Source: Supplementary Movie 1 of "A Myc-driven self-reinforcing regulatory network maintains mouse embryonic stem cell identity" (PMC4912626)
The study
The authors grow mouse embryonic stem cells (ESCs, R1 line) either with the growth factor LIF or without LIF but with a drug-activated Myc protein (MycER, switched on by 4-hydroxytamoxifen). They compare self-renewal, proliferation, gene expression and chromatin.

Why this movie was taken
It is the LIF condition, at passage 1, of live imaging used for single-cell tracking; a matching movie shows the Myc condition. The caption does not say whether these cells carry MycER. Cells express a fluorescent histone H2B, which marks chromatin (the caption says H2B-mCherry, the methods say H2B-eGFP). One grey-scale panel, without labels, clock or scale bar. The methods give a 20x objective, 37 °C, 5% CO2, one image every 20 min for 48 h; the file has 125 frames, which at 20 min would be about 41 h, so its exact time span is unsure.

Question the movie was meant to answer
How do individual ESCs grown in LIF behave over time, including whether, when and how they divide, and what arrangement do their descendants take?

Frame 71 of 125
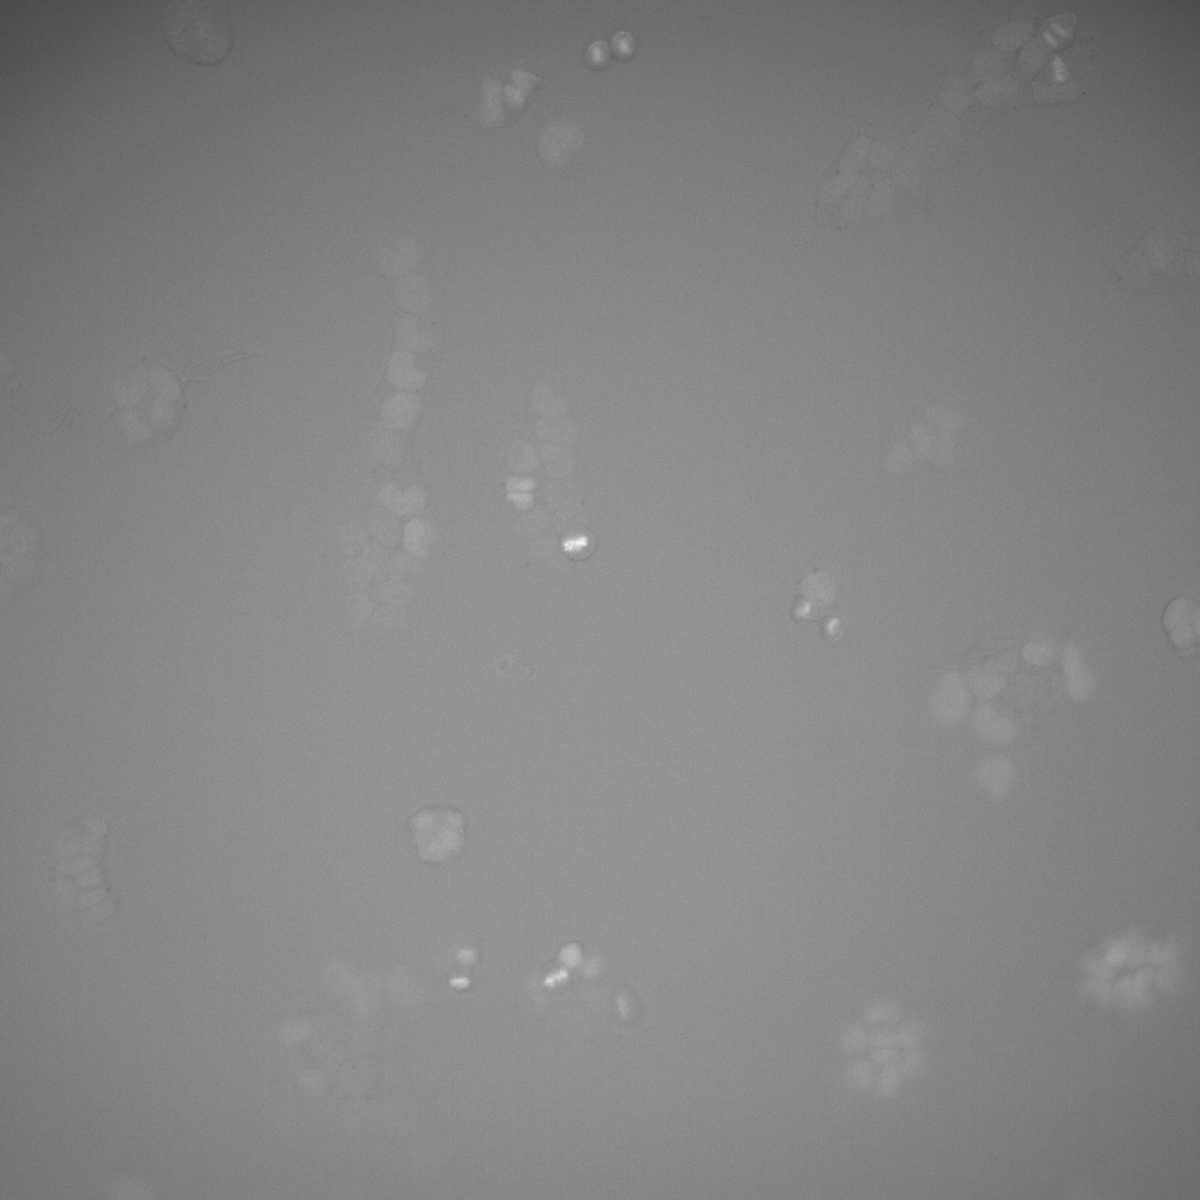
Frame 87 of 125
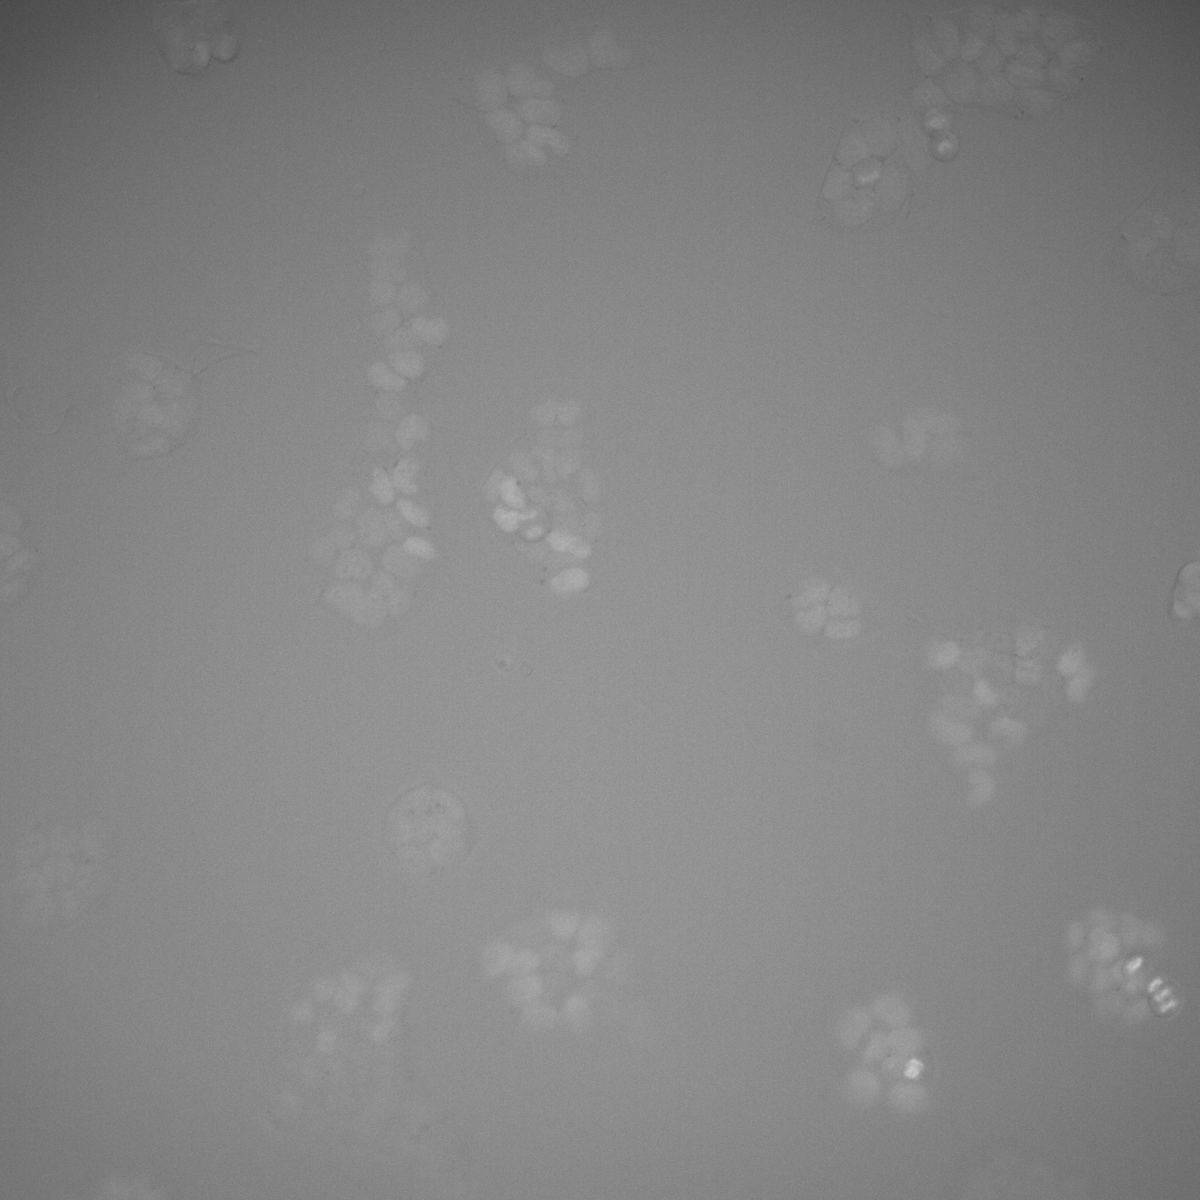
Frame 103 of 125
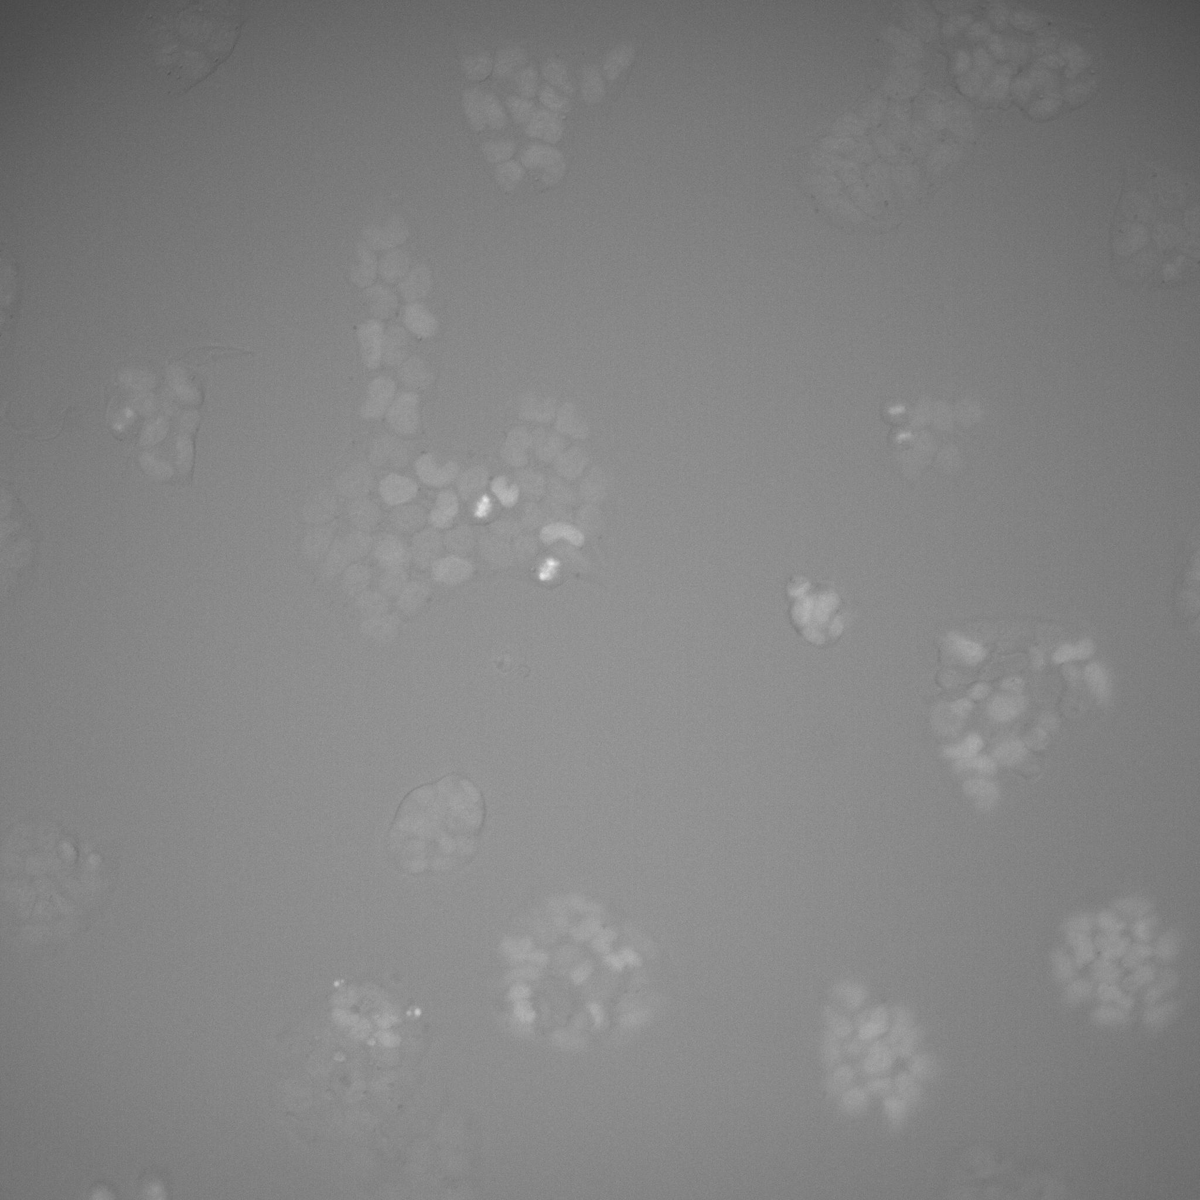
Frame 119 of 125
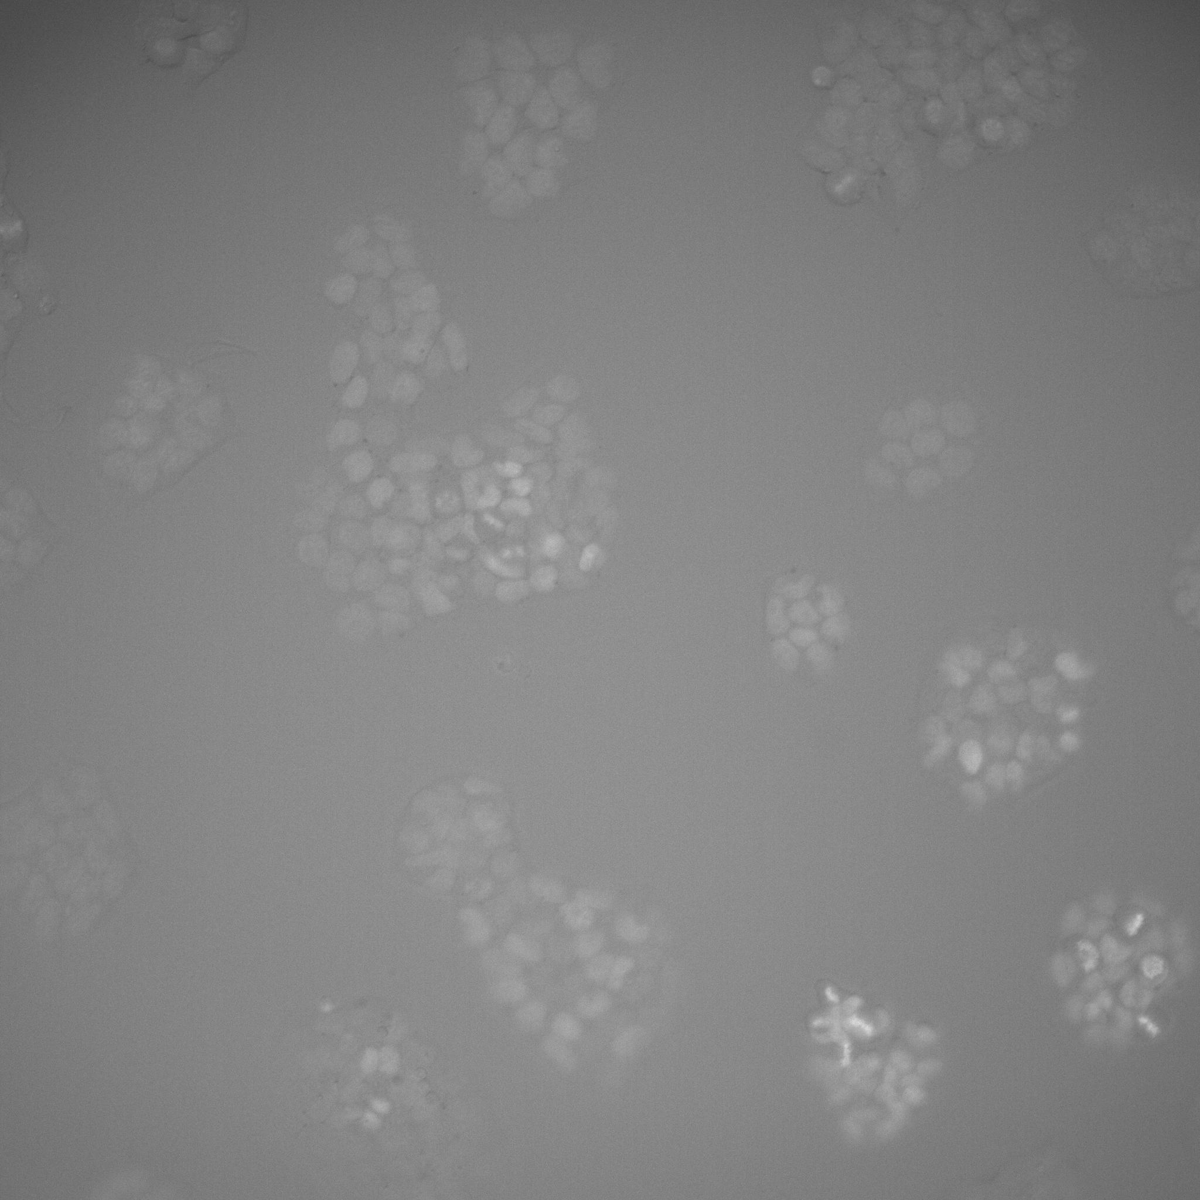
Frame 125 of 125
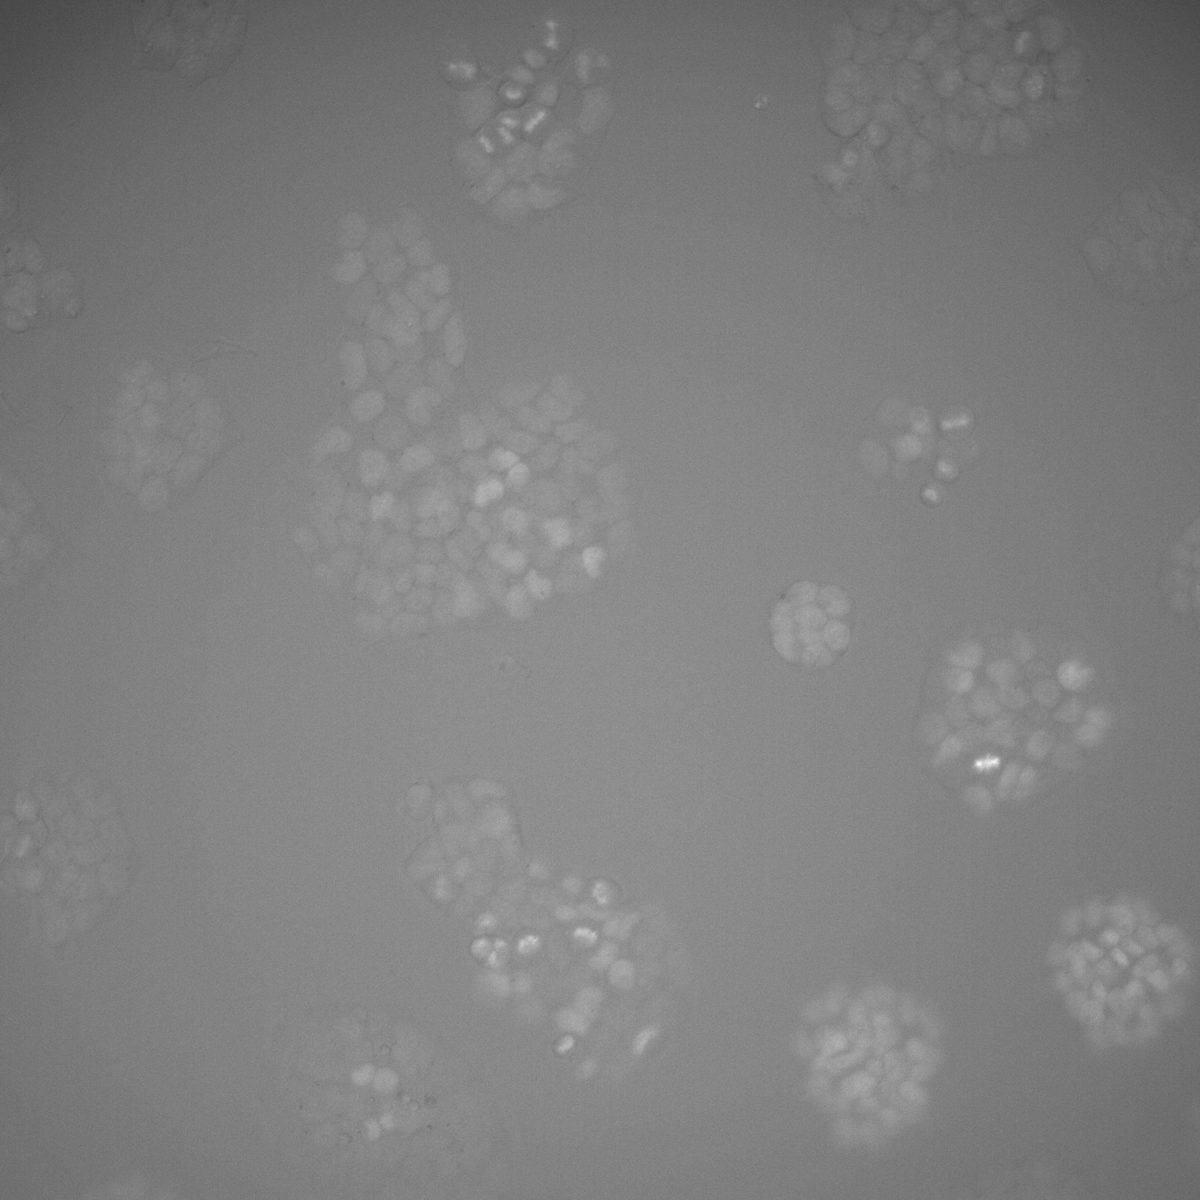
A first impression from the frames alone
A colony apparently built from more than one founder keeps two mitotic phases instead of converging. In the frames, a separate dim cell on the left of this group joined it around frames 43-57. The colony then divided in two distinct bouts: first at its left/lower-left side (75-78), then at its right side and interior (86-89). Later figures again span an early set (107-110) and a late set (117-121), about 31-32 frames after each earlier bout. The neighbouring colony, which looks like a single starting cell in the early frames, divides in one tight bout per round. If a shared local signal drove the clustering, the phases of touching cells should converge. Inference: timing is inherited by lineage, and contact does not reset it within one or two rounds. I could not track the later positions (107-110) back to the left-side cells, so the two-phase reading is tentative.

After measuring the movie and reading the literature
Merged stem-cell families keep separate division clocks
In three of three mixed mouse stem-cell colonies that could be scored, two groups of cells sharing one colony divided in separate bouts, and the delay between the groups did not shrink over two to three rounds of contact.

The claim: a colony made by two founders kept two division phases after they touched. The two phases are there, and they recur in 3 of 3 mixed colonies that I could score. Two tests are missing or adverse and come first. Deliberate mixing of marked clones cannot be done from the files. And in the main movie, one key identity is unresolved: a backward fit of three overlapping nuclei went against my labelling in 3 of 4 runs.

In the main movie, L and R stand apart at frame 1. L divides at 14; one daughter moves onto R at 15-16, its sister stays alone until about 46. R divides at 23-24. At 44 the isolated L daughter divides, and so does one of the three touching cells; the other two follow at 54-56. If that touching cell is the L daughter, sisters with and without contact divided in the same frame. Otherwise cycles of about 20 and 40 frames must sit beside one of 30. I favour the first, as inference.

Next, 8 of 8 nuclei divide: 4 at 74-78 and 4 at 85-90, with none at 79-84. Blob fits place an L-labelled nucleus nearest to all four early mitoses in every run; two of these are the cells seen arriving separately. The late four are R by elimination. One (89-90) sits among cells that had already divided. A last round again has two bouts, untraced. The gap is about 9-11 frames throughout.

Two other movies avoid tracking, because bright and dim H2B cells share a colony. In p9 LIF the bright cells lead the dim by about 7, 10, 13 and 14 frames. In p1 Myc, dim cells lead bright by about 2, 6 and 7, in contact from frame 1. Neither gap closes; both grow, so the clones probably also differ in cycle length. That brightness marks clone is inferred.

Against this, a third group in p9 LIF came into phase with the bright clone, mostly before contact; one dim mitosis falls in a bright bout; and the p1 Myc bouts abut at 76. Weak coupling is not excluded. Mechanism is untested.

The paper plots lineage trees of single clones, not mixed colonies. Inherited timing in mouse ESCs is known (PMC7018508); kinship over proximity is known for fate in a cancer line (PMC6299096); stromal work discarded touching colonies (PMC13473582). What is left as new is small: three unplanned mixed colonies in which contact did not bring the two groups into step.

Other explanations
1. Contact signal pulls neighbours into phase. For: mitoses in a bout are often adjacent; the third group in movie 3 came into phase. Against: gap not reduced in 3 of 3 colonies. About 0.05.
2. Position in the colony sets timing. For: 77-78 left, 85-87 right. Against: 74 top, 75 bottom, 89-90 upper left; bright and dim cells interspersed. About 0.03.
3. Chance grouping or identity swaps. For: blurred nuclei, a check backward fit (3 of 4 runs adverse), merged tracks in a check. Against: brightness label in 2 further colonies needs no tracking; 4+4 split with an empty window. About 0.04.
4. Clones differ in cycle length, so phases drift. Compatible with lineage control; likely in movies 2 and 3, where the lag grows. It means 'phase is kept' is too strong: it is not pulled together.
5. Imaging artefact. Excluded by a check and by clear metaphase and anaphase figures.

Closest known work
Nearest: PMC7018508 (opened by passages). Cycle lengths correlate up to second cousins in cancer cells, with large side-branch correlations also in mouse ESCs; spatial trends did not explain this in the cancer-cell data. Same: inherited timing in mouse ESCs. Left as new: two clones sharing one colony, followed before and after contact.
PMC6299096 (opened by passages): related colon cancer cells share fate, unrelated cells at similar distance do not. Same kin-versus-neighbour logic; differs in cell type and in readout (fate under drug).
PMC13473582 (opened by passages): bone marrow stromal clones are more synchronous than a non-interacting model; colonies that touched were discarded, and contact was judged unlikely to play a role. Differs: no merged colonies.
PMC8349555 (opened, search words only): no text on synchrony or merging found.
PMC9708068, PMC9822260, PMC9417417, PMC12271079: abstracts in search only.
Four searches for contact or mixed-clone synchrony gave no direct match.

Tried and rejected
Backward 3-blob fit of the touching trio, 41 to 24: 3 of 4 runs went against the identity proposed for the cell dividing at 44, 1 of 4 for it; left unresolved. Nearest-peak back-tracking: tracks merged. First all-movie mitosis detector gave no output; rerun on three movies, late counts inflated by interphase nuclei. Sharpness classifier in movie 3: not usable for dim cells after about 83. Neighbour colony as single-founder control: rejected. Movie 4 colony and the large main-movie colony: not informative. No permutation p-value: sisters are not independent. Round-4 descent not traced. Deliberate two-colour mixing cannot be done from these files.

